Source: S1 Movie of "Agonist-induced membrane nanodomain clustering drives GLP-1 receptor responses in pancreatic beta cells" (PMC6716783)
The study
The authors examine how the lipid environment of the plasma membrane and receptor palmitoylation relate to the behaviour of the glucagon-like peptide-1 receptor (GLP-1R), a hormone receptor and diabetes drug target, in beta cell lines and other cultured cells. One tool is methyl-β-cyclodextrin, which removes cholesterol from membranes.

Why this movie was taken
It is the vehicle-treated control for a matching movie of cyclodextrin-treated cells. Chinese hamster ovary (CHO) cells stably expressing human GLP-1R with an extracellular SNAP tag were labelled with the fluorescent probe SNAP-Surface 549 for 30 min, kept in vehicle for 1 h, then given the agonist exendin-4 (100 nM). The single channel, shown in grey, reports the labelled receptor. Live confocal imaging at 37 °C began immediately after agonist addition; methods give 0.33 frames per second (about 3 s apart) for 10 min, matching the 200 frames. One panel; no printed clock or scale bar.

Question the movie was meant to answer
Does the distribution of labelled receptor in the cell change over time after agonist addition without cholesterol depletion, and if so how?

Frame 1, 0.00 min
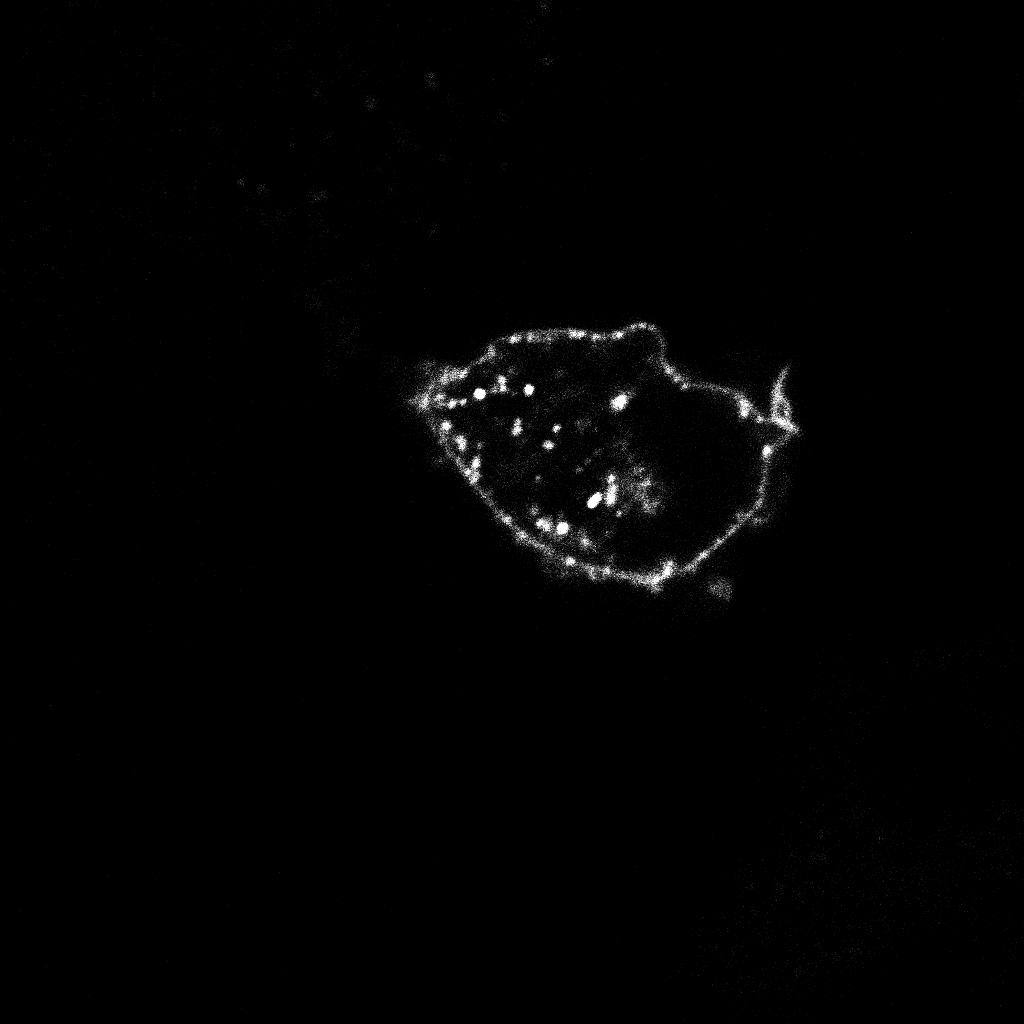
This CHO cell carries human GLP-1R, a class B G protein-coupled receptor, and exendin-4 has just been added to activate it. In other work, agonist binding couples the receptor mainly to Gs and raises cAMP, and the active receptor then gathers in membrane domains and is internalised into endosomes, which shapes how long and where it signals. SNAP-Surface 549 does not cross membranes, so it tags receptors that were exposed at the surface during labelling; any label inside has since been endocytosed. The movie asks how that pool redistributes with membrane cholesterol left intact.

At the start, much of the receptor still lines the plasma membrane, tracing a continuous outline and a thin protrusion at one end. The outline is already uneven, with brighter spots that could be receptor clusters, endocytic sites or membrane folds. The cytoplasm also holds bright vesicles, mostly on the side away from a large dark area that is probably the nucleus, with a fainter, diffuse patch beside it, perhaps a perinuclear endosomal or Golgi-region compartment. These vesicles probably formed by constitutive uptake during labelling and the hour in vehicle, although a very early agonist response cannot be excluded without a pre-agonist frame. Agonist-driven uptake must therefore be judged as a gain over this existing pool.

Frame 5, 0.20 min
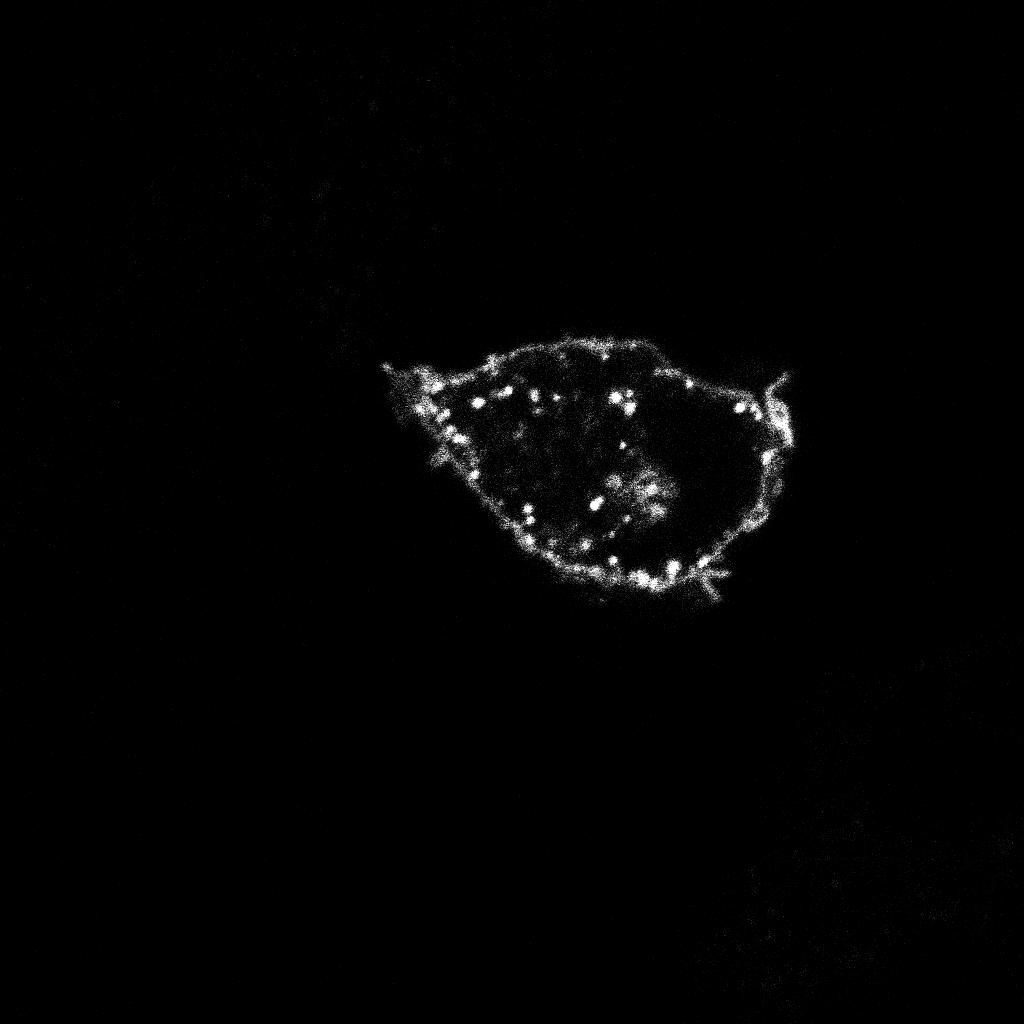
Twelve seconds after the first frame, the receptor has not clearly redistributed: GLP-1R still lines the whole plasma membrane, and the cytoplasm holds a similar scatter of vesicles. That is unsurprising so early, because exendin-4 must bind and active receptors must be recruited into endocytic sites before much cargo can move inward.

The vesicle pool itself is dynamic. Some mid-cytoplasmic vesicles fade while others appear, and the bright spot beside the nucleus resolves into two, either by fission or because two neighbouring endosomes moved apart. The elongated vesicle near the perinuclear patch barely moves. Such a mix of mobile and nearly stationary endosomes would fit intermittent motor-driven transport.

Bright puncta along the lower margin are more prominent and could be early receptor clusters or forming endosomes. However, thin protrusions come into view at the cell edge at the same time, suggesting a focal shift that could also make vesicles appear or vanish, so this is not yet evidence of agonist-driven uptake.

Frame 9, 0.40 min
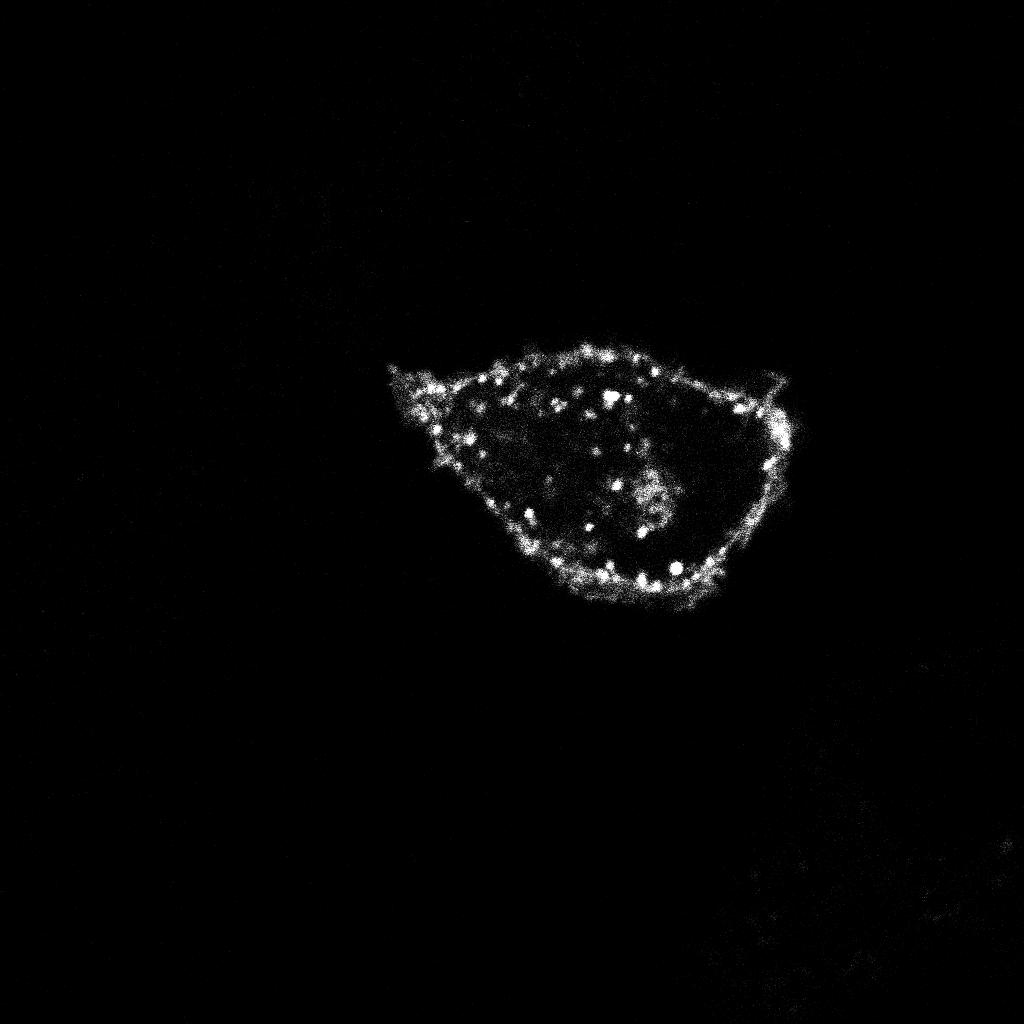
The surface receptor is becoming more clustered, the first change here that would fit an agonist response. Along the margin above the nucleus, GLP-1R went from a fairly smooth line to a row of discrete puncta, which built up over several frames and largely held their places, so they are not flicker. Active receptors are probably gathering into membrane domains or coated pits, some with vesicles just beneath. The outline persists, so most surface receptor has not been internalised.

At the lower margin, one bright spot that touched the membrane is now a round body just inside it, as expected of an endosome moving inward, though its scission was not resolved. The elongated vesicle called nearly stationary earlier has dimmed and can no longer be followed, while the bright vesicles beside the nucleus have regrouped, by fusion or by overlap.

The lower edge also broadens and blurs as protrusions lose definition, so focal drift into a more sloping membrane could expose some of these puncta.

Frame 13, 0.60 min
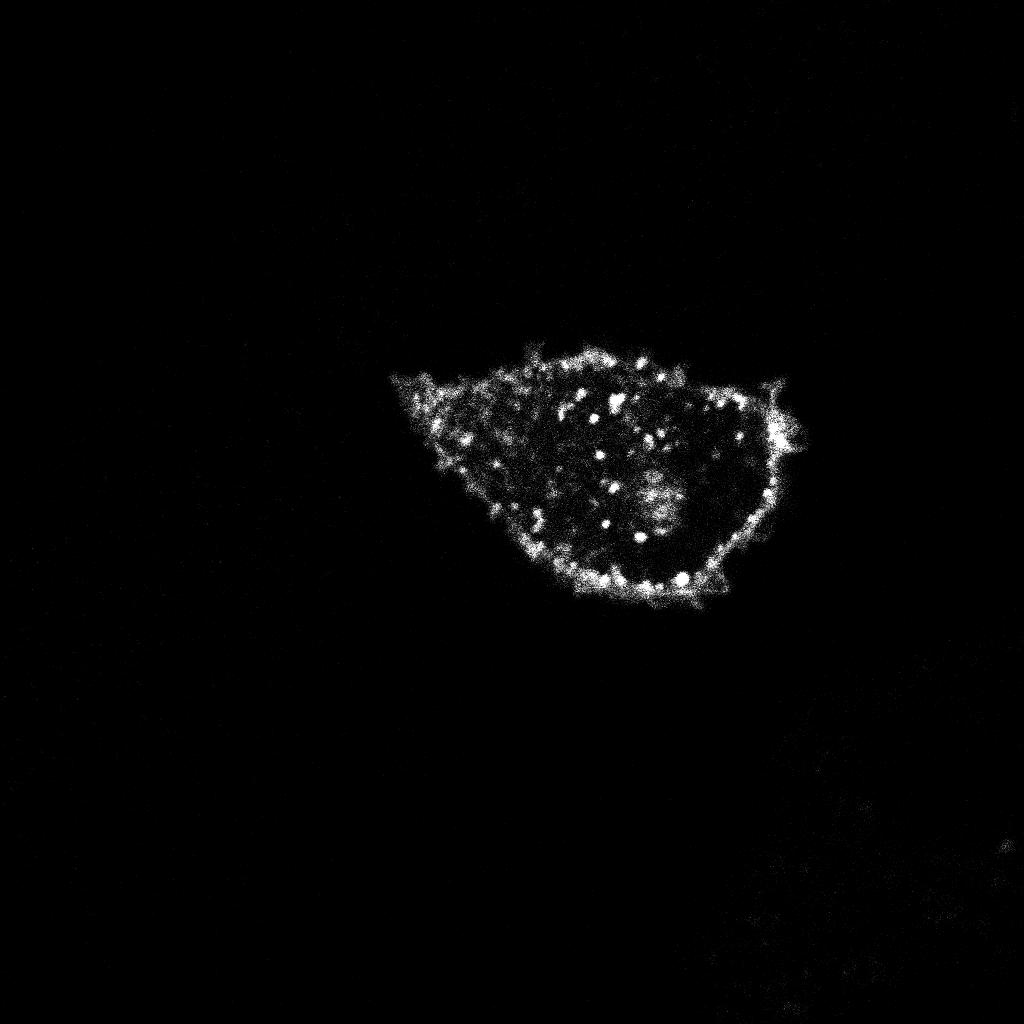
The cell interior now shows more GLP-1R-bearing vesicles, but the optical section is probably shifting too, so this is not yet clear agonist-driven uptake. Toward the pointed end, the crisp membrane line gives way to grainy receptor signal across the cytoplasm, as expected if the focus is grazing the sloping upper or lower membrane. A few puncta also now lie within the presumed nuclear area, where endosomes should sit only above or below the nucleus.

Several mid-cytoplasmic vesicles brighten over successive frames and then persist, so they are real compartments, either gaining receptor or coming into focus. Near the blunt end, two small puncta give way to one brighter spot, perhaps by endosome fusion or overlap.

The large round body at the lower margin moved back against the membrane, which weakens my earlier reading of it as an endosome moving inward; it may be shuttling or tethered near the cortex. Most of the outline still carries receptor.

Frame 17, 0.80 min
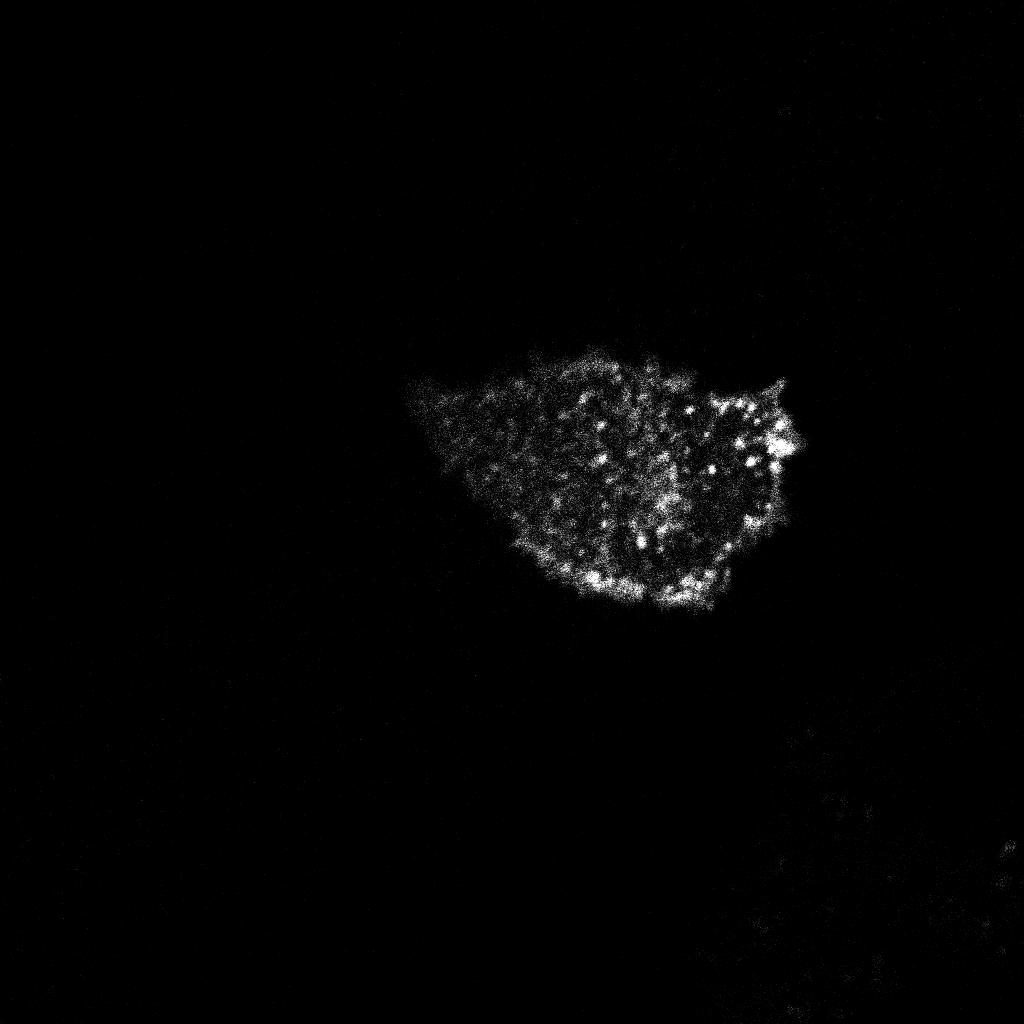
GLP-1R has not suddenly left the pointed half of the cell. The optical section is probably moving onto the sloping upper or lower membrane, strengthening the earlier suspicion of drift. The receptor outline there softens gradually, then within a single 3-second step both the outline and most nearby vesicles fade together, leaving a fine grain across the cell. That is too fast and too coordinated for endocytosis, and fits receptors seen face-on in a membrane sheet, perhaps in small clusters. The dark nuclear area also shrinks, as expected near the top or bottom of a nucleus.

The blunt end still shows its margin, and receptor-bearing vesicles appear one after another beside and over the nucleus and then persist for several frames. Fresh uptake could contribute, but existing endosomes coming into the section explain them equally well. The large round body at the lower margin dims and can no longer be followed, so its fate is unknown. Net internalisation cannot be judged from this interval.

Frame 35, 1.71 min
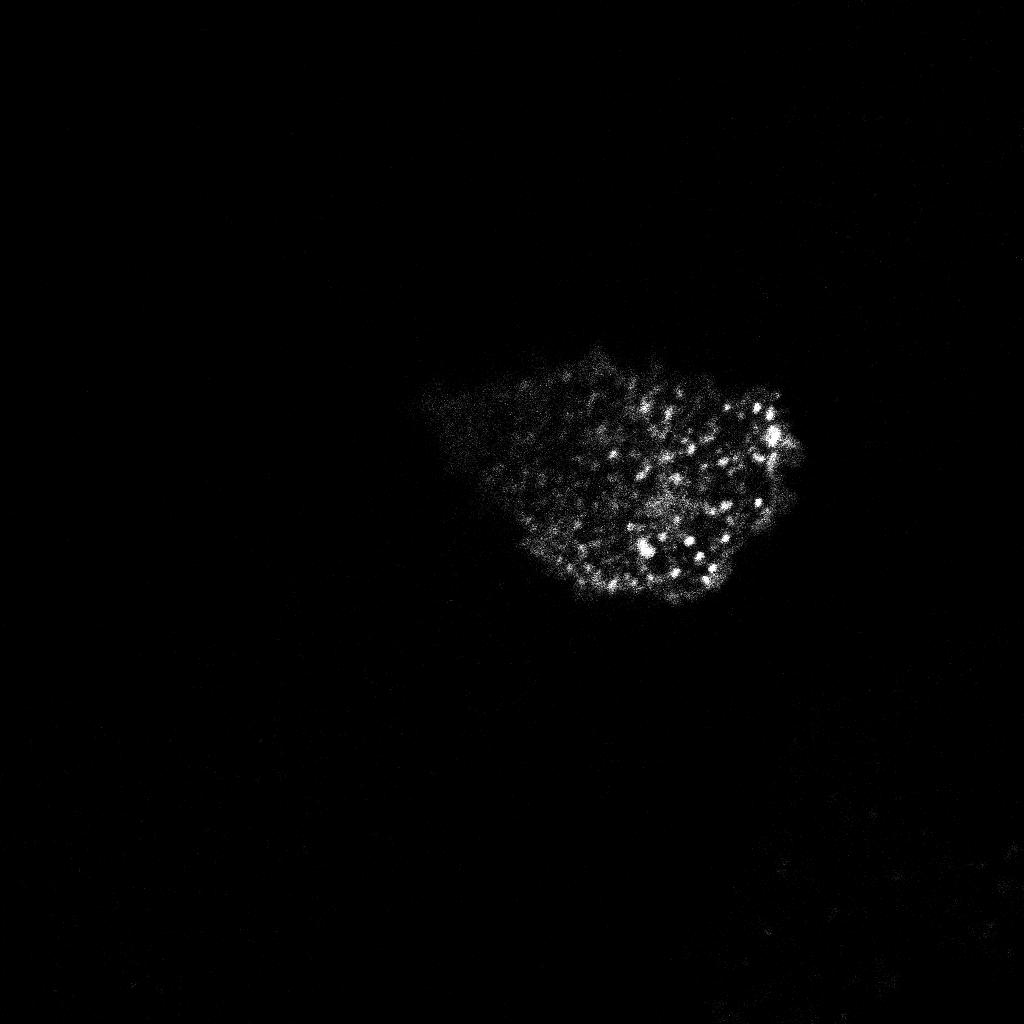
GLP-1R cannot yet be shown to have moved from the surface into endosomes, because the focus keeps wavering. The pointed half regains signal by about 0.9 min, fades until about 1.3, largely recovers by about 1.5, then fades again; swings that reverse within seconds are not endocytosis. In the blunt half, the number of distinct vesicles away from the edge hardly changes, staying at roughly 50 to 60 from 0.80 min onward, so these compartments persist there without clearly accumulating.

The surface pool gives a better hint: the receptor band along the lower margin is thinner, and a dense patch at its corner breaks into separate puncta at and just inside the edge. This is as expected if clustered receptors are pinching off into endosomes, though no scission is resolved and a changed section could thin the band too.

One vesicle deeper inside, above the lower margin, stays almost in place while growing larger and brighter through these focus swings, so it is probably gaining receptor, perhaps by fusing with incoming endosomes. Some surface receptor remains.

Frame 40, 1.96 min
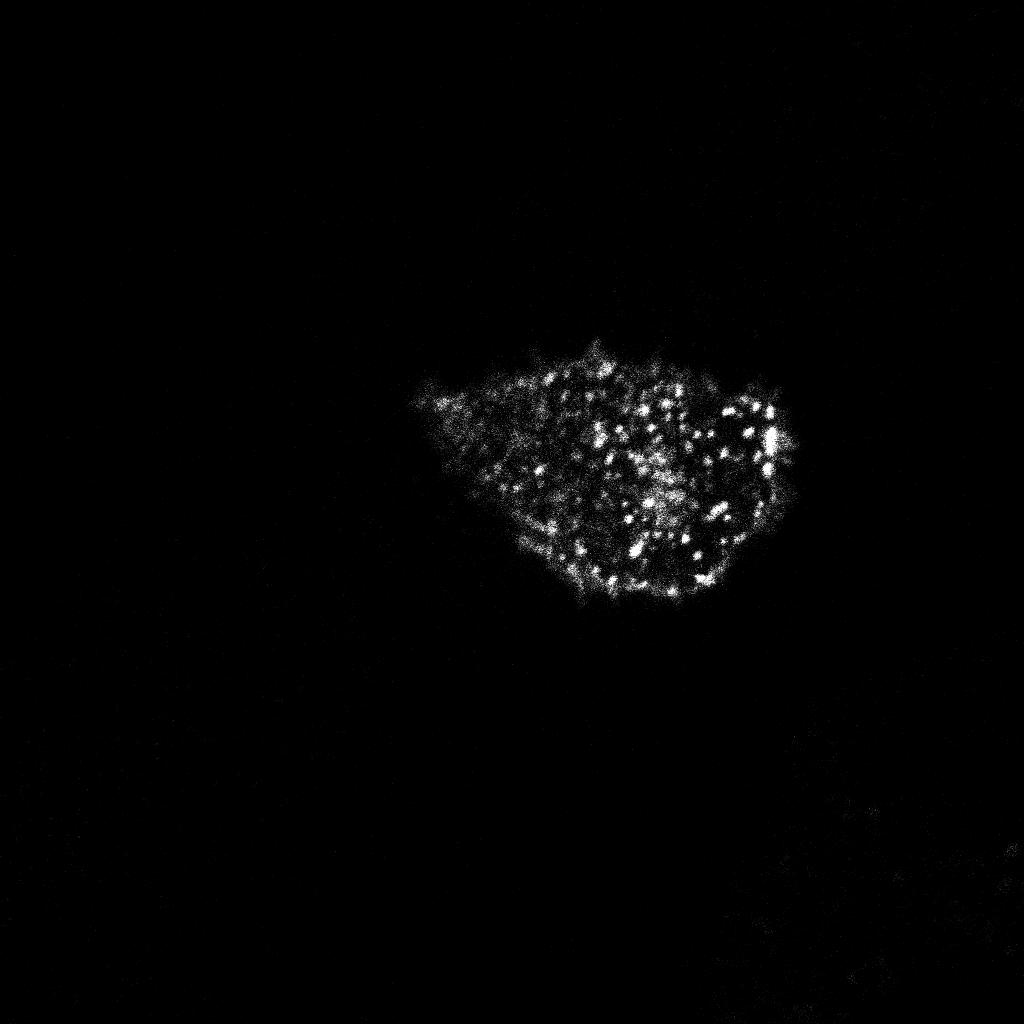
GLP-1R is now visible in many discrete vesicles across the cell as well as in a beaded surface outline, but the gain over this interval is mostly optical. Signal in the pointed half fades further until about 1.86 min, then much of the cell brightens within one 3-second step, bringing about ten more vesicles into view in the blunt half at once, too fast for trafficking. Once sharper, the lower margin is a thin line studded with puncta rather than the earlier band, as expected if receptors are clustering at endocytic sites. Receptor still lines part of the edge, most strongly at the blunt end.

Vesicles also surround the diffuse perinuclear patch, perhaps endosomes converging there, though no inward track is resolved. Grain over the presumed nuclear area shows that the section still differs from the first one, so uptake can only be judged when a comparable section returns.

The large vesicle above the lower margin dims, then returns smaller and more elongated, so its earlier growth may have been partly focus rather than receptor gain.

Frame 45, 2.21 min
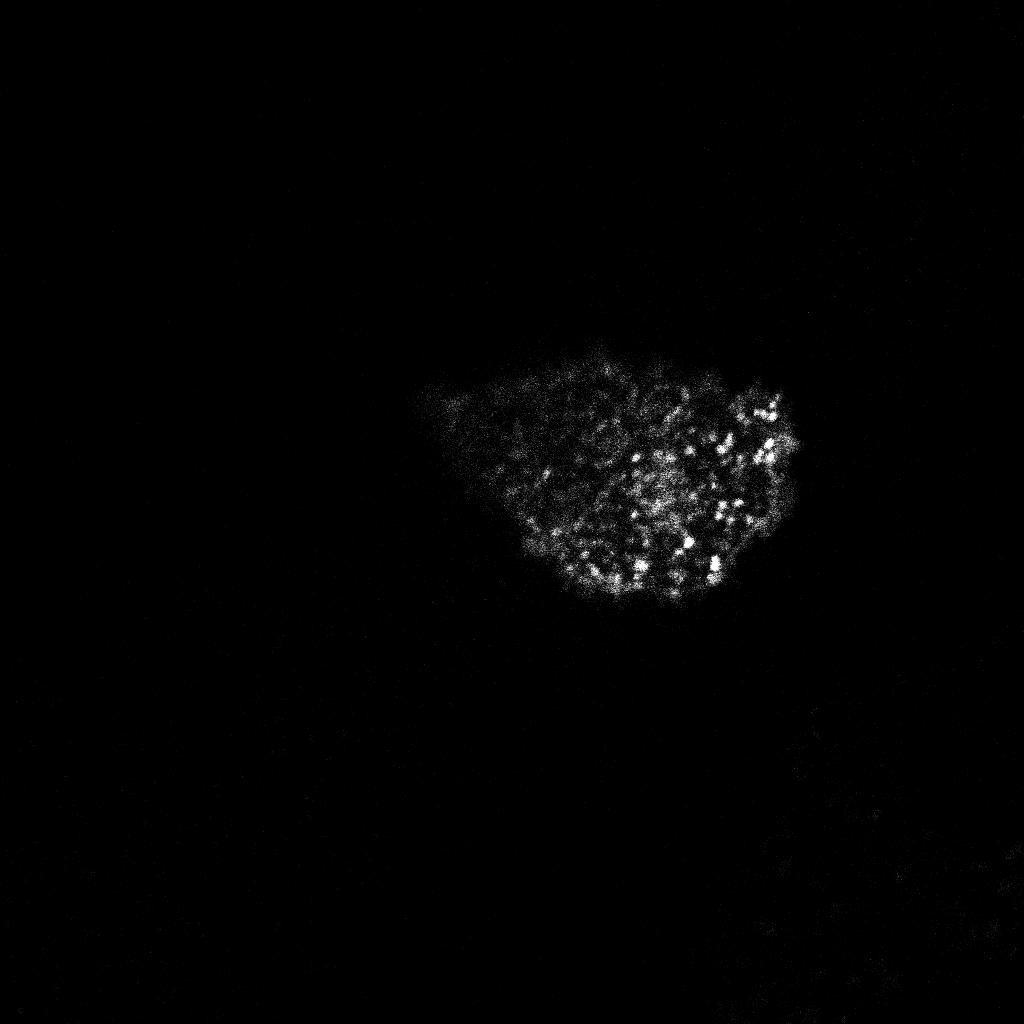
The optical section is drifting again, so the dimming does not measure GLP-1R internalisation. Signal fades over about 15 s, first and most strongly toward the pointed end, taking edge and vesicles with it, whereas endocytosis should shift receptor inward rather than dim both.

Against that fade, a few compartments in the blunt half stay bright and can be followed. At the lower corner, a flattened patch on the margin condenses into a compact, brighter body, then extends slightly inward and resolves into two lobes. This fits clustered receptor budding into an endosome, or an endosome tethered at the cortex and reshaping; separation from the membrane is not resolved. The bright strip at the blunt edge likewise gives way to separate puncta at or just inside it, consistent with continued clustering or uptake.

Deeper in, an elongated vesicle persists, then appears as several neighbouring spots, perhaps by endosome fission or separation of adjacent vesicles.

